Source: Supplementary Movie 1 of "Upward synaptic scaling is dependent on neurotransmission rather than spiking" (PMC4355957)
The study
The authors grow dissociated embryonic rat cortical cultures (neurons and glia) on microelectrode arrays, and separately manipulate spiking and AMPA-receptor transmission to ask what triggers homeostatic changes in synaptic strength. Neurons carry channelrhodopsin-2 (ChR2-eYFP, synapsin promoter), so that blue light can stimulate them.

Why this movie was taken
It is part of checking the optical stimulation method. Cells are loaded with the red-shifted calcium dye Rhod-3 (greyscale, brighter when calcium rises). Widefield fluorescence, background-subtracted, played in real time. One field of one culture is shown in three successive labelled sections: a spontaneous network burst ("control burst"), photostimulation without drug, and photostimulation with CNQX, which blocks AMPA/kainate receptors. A network burst is a period of spiking across the culture. Stimulation is a 10 ms blue light pulse; this light can pass through the filters to the camera, and that signal is not calcium. Frame interval and spatial scale are not stated.

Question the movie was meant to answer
How do calcium signals across the culture compare between spontaneous activity and light stimulation, with and without CNQX?

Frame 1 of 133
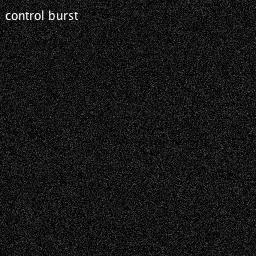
The culture is a recurrent network of rat cortical neurons growing among glia, and at this moment it is between bursts, with no detectable calcium rise in any cell. Rhod-3 shows only noise, even when brightened. Because the background is subtracted, resting cells vanish along with their baseline dye signal, so the blank field means no change in calcium, not an absence of cells; isolated single spikes could also be lost in the noise.

In such cultures, excitatory neurons drive one another through glutamate acting on AMPA receptors, with NMDA receptors prolonging the depolarisation and inhibitory neurons restraining it. Chance firing in a few cells can therefore recruit the whole network into a burst. Each spike opens voltage-gated calcium channels, and repeated spiking builds up the somatic calcium that Rhod-3 reports. Calcium then falls over a second or so as pumps and exchangers clear it.

The experiment will compare a spontaneous burst with one triggered by light, in which channelrhodopsin-2 depolarises many neurons directly. CNQX then removes AMPA/kainate transmission, testing whether light can still make neurons across the culture fire when their main fast excitatory link is blocked. That would separate spiking from AMPA-receptor transmission, which are normally coupled.

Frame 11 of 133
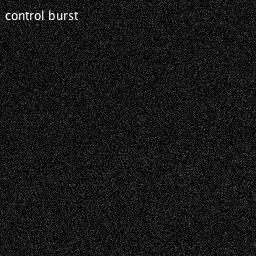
The network stays between bursts through this interval: no neuron shows a calcium rise that stands out from the noise or persists from frame to frame, so there is no sign yet of firing spreading through the culture. A burst needs enough neurons firing close together for their AMPA-receptor inputs to sum and recruit others. The quiet here fits a network still below that point, though sparse spiking could continue unseen, because one or two spikes admit too little calcium to register with this dye in widefield.

In similar cultures, the pause between bursts is usually attributed to recovery of depleted transmitter vesicles and decay of potassium currents left by the previous burst; this movie cannot show either. The steady baseline is still useful, because a later rise shared by many cells can be read as new calcium entry rather than slow drift.

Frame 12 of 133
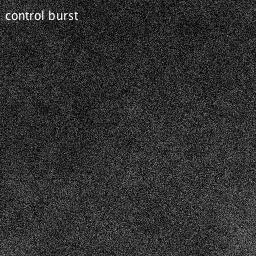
The network has probably just begun a spontaneous burst. Within a single frame, Rhod-3 rises over nearly the whole field after a flat baseline, so many neurons appear to be taking up calcium almost together. No blue pulse is expected in this section, so stray stimulation light is an unlikely cause; a lamp flicker would fade at once, whereas a burst should keep building.

The rise is a haze without clear cell bodies. That fits calcium entering the dense mesh of dendrites and axons, blurred by widefield imaging; thin processes have little volume, so their calcium climbs quickly, while somata probably need more spikes. The increase is strongest toward one corner of the field. Firing may have arrived from that side, or cells may be denser there; one frame cannot separate these. Such rapid recruitment is what recurrent glutamatergic excitation would produce once enough neurons fire together.

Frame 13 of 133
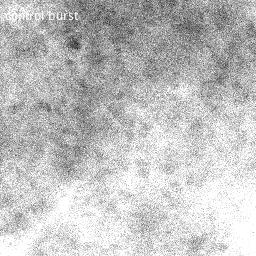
The burst is now at full network scale: Rhod-3 climbs steeply everywhere between these two frames, so the small rise before it was the burst's onset and not a lamp flicker. Such an abrupt jump is what positive feedback would give. Each recruited neuron releases glutamate onto many others, AMPA receptors pass the excitation on within milliseconds, and repeated spikes, probably helped by NMDA-receptor current, load the cells with calcium faster than they can clear it.

The signal stays strongest on the side that led the previous frame. This fits firing that arrived there first, but denser cells or dye would look the same, and no wavefront is resolved because every region rises within one frame. The brightest areas are saturated, so their peak calcium cannot be compared. The glow is mostly diffuse, as expected from blurred neurites, with dimmer rounded patches that may be gaps, glia or somata whose calcium rises more slowly.

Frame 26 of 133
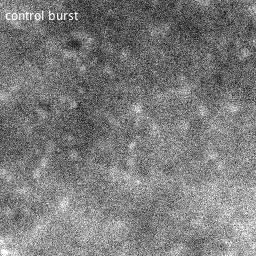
The burst peaks shortly after the previous frame, winds down, and then briefly revives before falling again. Rhod-3 climbs a little further, saturating much of the field, and begins to fall across the whole culture. Six to eight frames after the peak the signal turns round and rises for two frames in every region, by roughly a sixth of its level, before the decline resumes. The drop is set back by several frames, so the neurons probably fired a smaller second volley that let in new calcium; a lamp fluctuation is less likely, because the resting baseline is steady. In similar cultures NMDA receptors maintain the late phase of a burst (PMC6742722), so they could support such a volley, while vesicle depletion and calcium-activated potassium currents help end the burst. This movie shows none of these directly.

As the diffuse signal fades, small rounded spots stand out, probably neuronal somata, along with a few elongated streaks that may be thick dendrites or neurite bundles. Thin neurites clear calcium fast because they have much membrane for their volume, whereas somata hold it longer. The darkest rounded patch seen at onset stays well below its surroundings throughout, so it is probably not a slow-filling soma, but a gap or an unresponsive or poorly loaded cell. Calcium remains above the pre-burst baseline, so recovery is incomplete.

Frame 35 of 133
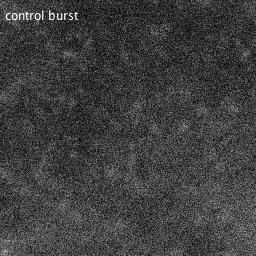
The neurons are now mainly clearing calcium, with no sign that the burst restarts. Rhod-3 falls together across the culture, steeply at first and then more slowly. That is expected when entry has largely stopped and pumps and exchangers remove calcium at a rate that drops with its concentration, with the dye's own calcium binding probably slowing the tail. No further rise interrupts the fall, so the earlier second volley did not lead to a third. Sparse spiking could still continue unseen.

The presumed somata dim along with the neurite haze. A few stay faintly visible while others nearly vanish, so slower clearance from cell bodies is only weakly supported; cells may differ in peak load, buffering or focus. The dark patch loses contrast as its surroundings fall toward its level, supporting a gap or unresponsive cell. A faint signal remains above the pre-burst baseline, strongest on the side that loaded most heavily, so recovery is nearly but not fully complete.

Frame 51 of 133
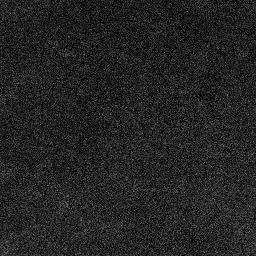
The neurons finish clearing most of the calcium left by the burst, and the network falls silent again as far as this dye can report. Rhod-3 sinks slowly across the whole culture without a rebound, and the side that loaded most heavily loses the most because it held the most residual signal. This long, shallow tail is what pumps and exchangers would produce as calcium nears its resting level, probably stretched by calcium unbinding from the dye and from the cells' own buffers.

A few presumed somata remain barely detectable while the neurite haze flattens into noise, which hints at slower clearance from cell bodies but is too faint to settle it. The "control burst" label has gone by this frame, yet the fading pattern continues smoothly, so this is probably still the same recovery and not a new section. The spontaneous event is thus a steep culture-wide rise, a small second rise early in the decline, and a much slower clearance: the reference for the light-evoked responses.

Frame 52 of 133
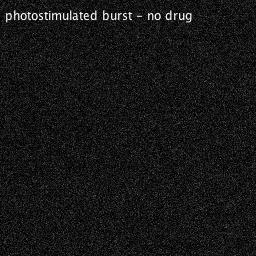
The neurons are at rest in a new recording, just before photostimulation without drug, with no calcium rise above the noise. The label changes and the faint residual Rhod-3 signal vanishes in a single frame; cells that were clearing calcium so slowly could not have emptied that fast, so this drop is a cut with a newly subtracted baseline. The control burst's last traces of recovery were therefore not followed to the end, and the time between the two recordings is unknown.

All the network's receptors are still available here. When the pulse comes, channelrhodopsin-2 should pass cations into many neurons at once and bring them to threshold, instead of waiting for chance firing to spread. AMPA-receptor transmission can then amplify and prolong that firing, so any response in this section will mix direct drive with recurrent excitation. No pulse or response is visible yet.

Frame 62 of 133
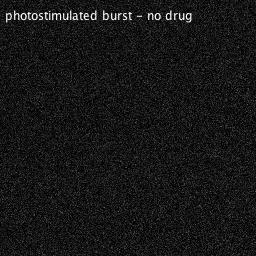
The network stays at rest through this interval: no neuron or patch of neurites shows a Rhod-3 rise that persists from frame to frame, and no pulse of stray stimulation light is visible. The neurons have therefore probably not yet been driven, and no spontaneous burst has started ahead of the pulse. Sparse spikes remain below what this dye can report.

This quiet matters for reading what follows. Cells that begin near resting calcium have room for a clear rise, and a flat baseline makes it easier to tie a later response to channelrhodopsin-2 opening, although a burst arising by chance at the same moment cannot be excluded from a single trial. The network's readiness is not visible: if its last burst was recent, depleted vesicles could weaken the recurrent part of the response while leaving direct light-driven firing largely intact.

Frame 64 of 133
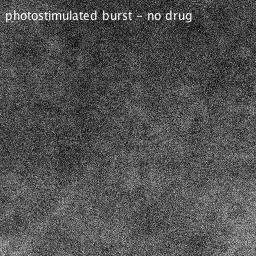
The blue pulse has just been delivered, and the neurons are beginning to load calcium in response. One frame ago the whole field saturated uniformly; that is the pulse itself reaching the camera, not calcium, and it hides anything the cells did during that exposure. The flash is over now, and what it leaves behind is a moderate, mottled Rhod-3 haze, strongest toward two neighbouring corners and without clear cell bodies.

Channelrhodopsin-2 opens within milliseconds of blue light, so many neurons could spike nearly together, admit calcium through voltage-gated channels and release glutamate that recruits others. A diffuse rise dominated by neurites looks like this, much as the spontaneous burst did at its onset. The rise follows the pulse immediately, which makes direct light drive the likely trigger and a coincidental spontaneous burst improbable.

Some lingering glow from the pulse, or from eYFP it excited, cannot be excluded in this one frame. A signal that keeps growing after the pulse would have to be calcium.

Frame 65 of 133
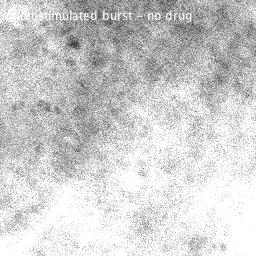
The neurons are now firing in a light-evoked burst: the moderate Rhod-3 haze of the previous frame climbs steeply across the field instead of vanishing. The pulse ended with the flash two frames ago, so this growth cannot be leaked light and must be calcium still entering the cells.

The climb has the same two-step form as the spontaneous burst, a small rise and then a jump within one frame. Channelrhodopsin-2 would start many neurons spiking together, and AMPA-receptor excitation probably recruits and re-excites others, though this section alone cannot separate the two. Areas already ahead in the previous frame gain most and now begin to saturate, so their calcium cannot be compared. This more likely reflects local density of neurites, dye or opsin than a travelling wave. Small rounded dark patches within the haze again suggest gaps, glia, or somata filling more slowly than the neurites.

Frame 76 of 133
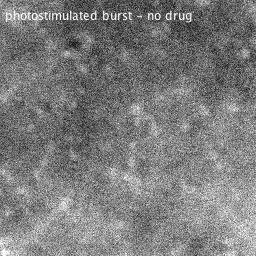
The neurons did fire a light-evoked burst, and they are now clearing its calcium. Rhod-3 climbs a little further, peaks about four frames after the pulse, and then falls everywhere to about half, as it did in a similar time in the spontaneous burst. The continued rise suggests that calcium entry outlasted the first spikes, as expected if AMPA-receptor excitation prolongs firing, although slow dye response could contribute. The fall pauses for one frame before resuming, at about the delay where the spontaneous burst rebounded, so a weak second volley is possible here too.

As the neurite haze fades, rounded spots and thin streaks stand out, probably somata and dendrites or neurite bundles. Several small patches that were dark at onset become brighter than their surroundings, which fits somata filling and emptying more slowly than neurites; the darkest stays dark, as it did in the spontaneous burst. Where the signal does not saturate, the two bursts reach nearly the same peak, so light probably engages much of the same network. Calcium has not yet returned to baseline.

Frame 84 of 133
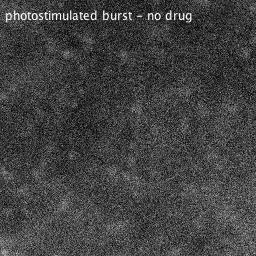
The neurons keep clearing calcium from the light-evoked burst, and nothing re-ignites the network. Rhod-3 falls across the whole culture without a second rise, and the drops become smaller toward the end, as expected when entry has largely stopped and pumps and exchangers slow as calcium falls. Channelrhodopsin-2 typically closes within tens of milliseconds of the pulse, so it is unlikely to be sustaining this tail.

The decay resembles that of the spontaneous burst at a similar number of frames after onset. Recovery therefore probably depends on the cells' own clearance and the dye, rather than on whether light or chance firing started the burst. The areas that loaded most lose the most signal. Streaks fade into the haze while a few presumed somata remain visible, again hinting at slower clearance from cell bodies, but other spots nearly vanish too. A faint signal persists, so recovery is incomplete, and sparse spiking could still go undetected.

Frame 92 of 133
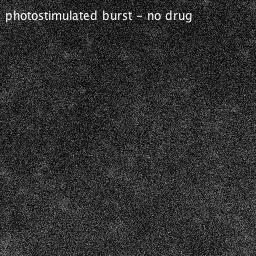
The neurons continue emptying the last of the calcium from the light-evoked burst, and the network stays quiet as far as Rhod-3 can report. The signal slips down gradually over the whole culture with no rebound in any region, so nothing after the brief pause early in the decline looks like renewed firing, and the single pulse has not set off a further burst. In similar cultures, depleted vesicles and lingering potassium currents make neurons hard to re-recruit just after a burst, which could explain this, but the movie does not show either.

The most heavily loaded areas again lose the most, so the culture is evening out toward baseline. The presumed somata now fade almost into the noise along with the neurite haze, so this interval adds little support for slower clearance from cell bodies. A faint residue remains, as it did late in the spontaneous burst, probably reflecting slow final extrusion and calcium coming off buffers and dye.

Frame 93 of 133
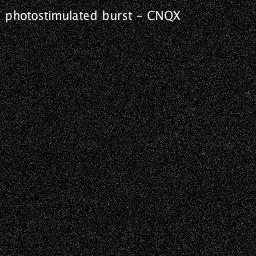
The neurons are now at rest in the third recording, with CNQX in the bath, and none shows a calcium rise above the noise. The residual Rhod-3 signal of the drug-free burst disappears in one frame as the label changes, far faster than the slow clearance before it, so this is another cut with a fresh baseline, and full recovery from that burst was not shown.

With AMPA/kainate receptors blocked, excitatory neurons lose their main fast means of recruiting one another, though channelrhodopsin-2, voltage-gated channels and glutamate release should remain usable. NMDA receptors are also spared, but magnesium limits their current unless the cell is already depolarised. Any response to the pulse should therefore depend mostly on direct light drive. This quiet frame does not itself show that CNQX works, because the culture was equally silent between bursts without it.

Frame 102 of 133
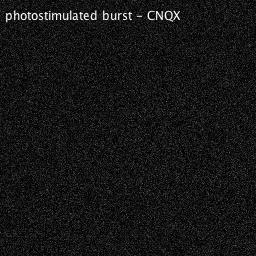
The neurons remain at rest in CNQX: Rhod-3 shows no rise that outlasts the flicker between frames in any region, and no stray pulse light appears, so channelrhodopsin-2 has probably not yet been driven and no spontaneous burst has begun. Sparse spikes could still pass unseen, as before.

The flat baseline also shows no sign of a slow calcium load building under the drug, although subtraction would hide any steady shift in resting calcium between recordings. With AMPA/kainate receptors blocked, chance spikes should recruit few partners, so a spontaneous burst is less likely here than in the drug-free section; cultures can still burst under such block, probably through NMDA receptors, but usually less often. A culture-wide rise from this baseline would therefore be easier to attribute to the light than the drug-free response was, provided it outlasts the pulse.

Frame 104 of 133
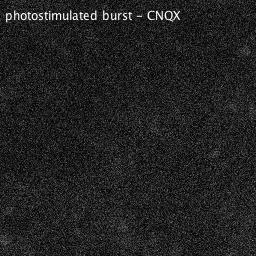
The blue pulse has been delivered in CNQX, and neurons are probably just beginning to respond. One frame ago the whole field whited out as the pulse reached the camera, as in the drug-free section; that was not calcium. Now the flash has gone and Rhod-3 lifts slightly above the noise over most of the field, with a few small, blurred spots that may be somata or clumps of neurites.

If this is calcium, channelrhodopsin-2 has brought neurons to threshold directly, with little help from AMPA receptors. In the first frame after the drug-free pulse the signal had already reached about a quarter of its peak and was several times stronger than here, so the response in CNQX starts more weakly or more slowly. Loss of recurrent AMPA excitation would explain that: in similar cultures, blocking AMPA receptors slows the recruitment of neurons into a burst (PMC6742722). A pulse falling later within its exposure could also contribute. The near-dark field shows that the flash itself leaves almost no afterglow, but a lift this faint could still include some.

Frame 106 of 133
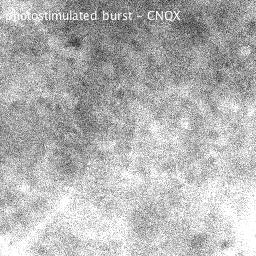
In CNQX, neurons across the culture are now firing in response to the light. Rhod-3 climbs from a faint lift to a moderate haze and then to partial saturation in consecutive frames, so the weak start was an early moment of the response, and not a sign of its final size. All this growth comes after the flash has ended, so leaked light cannot produce it. It reaches this level about one frame later after its pulse than the drug-free response did, a lag that again fits slower recruitment without AMPA receptors.

With AMPA/kainate receptors blocked, direct channelrhodopsin-2 drive is the likeliest trigger. NMDA receptors on already depolarised cells may prolong the firing, and channelrhodopsin-2 itself passes a little calcium. Incomplete block by CNQX cannot be excluded from these frames.

The signal is again strongest toward two neighbouring corners, which fits local neurite, dye or opsin density. Some presumed somata stand out early, while the darkest rounded patch stays dim, as in the other bursts. Saturation of the brightest areas prevents comparing their peaks.

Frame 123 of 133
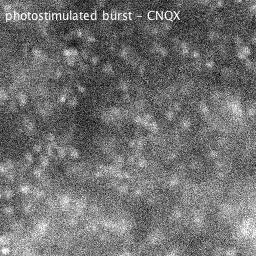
The neurons did fire a culture-wide burst in CNQX and are now clearing its calcium. Rhod-3 climbs further, peaks about eight frames after the pulse instead of four without drug, holds near that level for several frames, then falls everywhere with no clear second rise. It takes about 19 frames from the pulse to fall to half, against 13 without drug. Where the signal does not saturate, the peak is only slightly lower. Channelrhodopsin-2 can therefore drive widespread calcium entry, most likely through spiking, with AMPA/kainate transmission blocked, assuming the block was complete. The slower build-up and longer hold fit firing sustained by NMDA receptors; in similar cultures, blocking AMPA receptors slows recruitment and lengthens bursts (PMC6742722).

Many rounded spots, probably somata, already show near the peak where the haze is not saturated, and stand out more as it fades. At the same overall brightness they contrast more with the haze than in either drug-free burst, so cell bodies load more, or keep their calcium longer, relative to neurites; a small focus change could contribute. The darkest patch again never fills, which fits a gap or an unresponsive cell. Calcium is still above baseline.

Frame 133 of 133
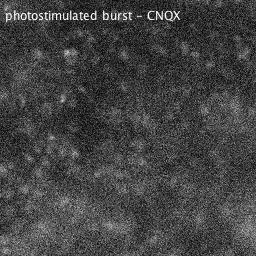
The neurons keep clearing calcium after the light-evoked burst in CNQX, and the network does not re-ignite. Rhod-3 falls across the whole culture with no second rise, and the most heavily loaded areas lose the most. Many presumed somata stay visible while the neurite haze around them sinks toward noise. This again favours slower clearance from cell bodies, although others fade with the haze, and higher peak loads could contribute.

About 30 frames after the pulse, roughly a fifth of the peak signal remains, against about a tenth at the same delay in both drug-free bursts, so calcium lasts longer here. Firing that continued longer, as the held peak suggests, is the likeliest reason, but the fall itself is also somewhat slower. The resting noise is nearly equal in the sections, so a different display scaling is unlikely to explain this; one trial per condition still limits it.

The movie ends before full recovery. All three bursts show culture-wide calcium rises and slow decays, so light can probably drive widespread spiking without AMPA/kainate transmission, if CNQX blocked it fully. The block itself is not shown.

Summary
The culture is a recurrent network in which excitatory neurons recruit one another, mainly through AMPA receptors. Spikes open voltage-gated calcium channels, and Rhod-3 reports the calcium that enters. The network rested until frame 11. It then burst spontaneously, with a small rise at frame 12, a steep culture-wide climb at 13, and a peak near 15. A smaller culture-wide rise at frames 22–23 was probably a second volley. Neurons cleared most of the calcium by frame 51.

Frame 52 begins a new recording. The blue pulse whites out frame 63 and is not calcium. A burst follows at once: a haze at frame 64, a steep climb at 65, a peak near 67, then clearance through 92, with a brief pause at 71–72. From frame 93, with CNQX present, neurons rested until the pulse at frame 103. Calcium lifted faintly at 104, loaded strongly by 106, held near its peak at about 108–113, and was still clearing at 133.

Channelrhodopsin-2 probably started both light-evoked bursts by depolarising many neurons directly. NMDA receptors probably sustained firing in CNQX. Times are frame numbers because the interval is unstated.

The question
The movie answers largely yes, qualitatively. Calcium rose across the culture in all three sections, quickly and with a slower decay (frames 12–51, 64–92, 104–133). Both light responses began in the frame after a visible pulse and grew once it had ended, so the main signal is calcium and not stray light. The drug-free light response closely resembles the spontaneous burst: nearly the same peak where the signal is unsaturated, and half-decay about 13 frames after the pulse, against 14 after spontaneous onset. CNQX does not abolish the response, and its peak there is only slightly lower. It does start more slowly, peaking about eight frames after the pulse instead of four, and lasts longer, falling to half at about 19 frames.

The movie does not show equal spike counts, because Rhod-3 reports spiking indirectly, and peaks in the brightest areas are saturated. Each condition has one trial, and the completeness of the block is not shown. In related cultures, bursts persist under AMPA-receptor block, probably through NMDA receptors, and light pulses evoke bursts resembling spontaneous ones (PMC11213567).

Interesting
1. Calcium builds more slowly and lasts longer in CNQX: about a fifth of the peak remains at frame 133, against a tenth at the same delay in both drug-free bursts. In rat cortical cultures, blocking AMPA receptors slows recruitment and lengthens bursts, which NMDA receptors maintain (PMC6742722), so a shift to NMDA-driven firing is likely. Confidence is moderate, as this is one trial; resting noise is nearly equal in the sections, so display scaling is an unlikely cause. Repeated unsaturated trials with electrode recordings, with and without an NMDA blocker, would test this.

2. Several patches that are dark at onset turn bright as the haze fades (frames 65–77), and many presumed somata outlast the haze, most clearly in CNQX (frames 117–133). Cell bodies probably fill and clear calcium more slowly than neurites because they have less membrane per volume. Confidence is moderate, as peak load or focus could contribute. Confocal imaging of single neurons, fitting rise and decay in each compartment, would test this.

3. The spontaneous burst rebounds at frames 22–23 and the drug-free light burst pauses at 71–72, at a similar delay after onset, while the CNQX burst shows neither. AMPA receptors may support a late volley. Confidence is high that the spontaneous rebound occurred, but low on its cause and on the effect of CNQX. Electrode recordings aligned to burst onset would show whether a second volley occurs and whether CNQX removes it.

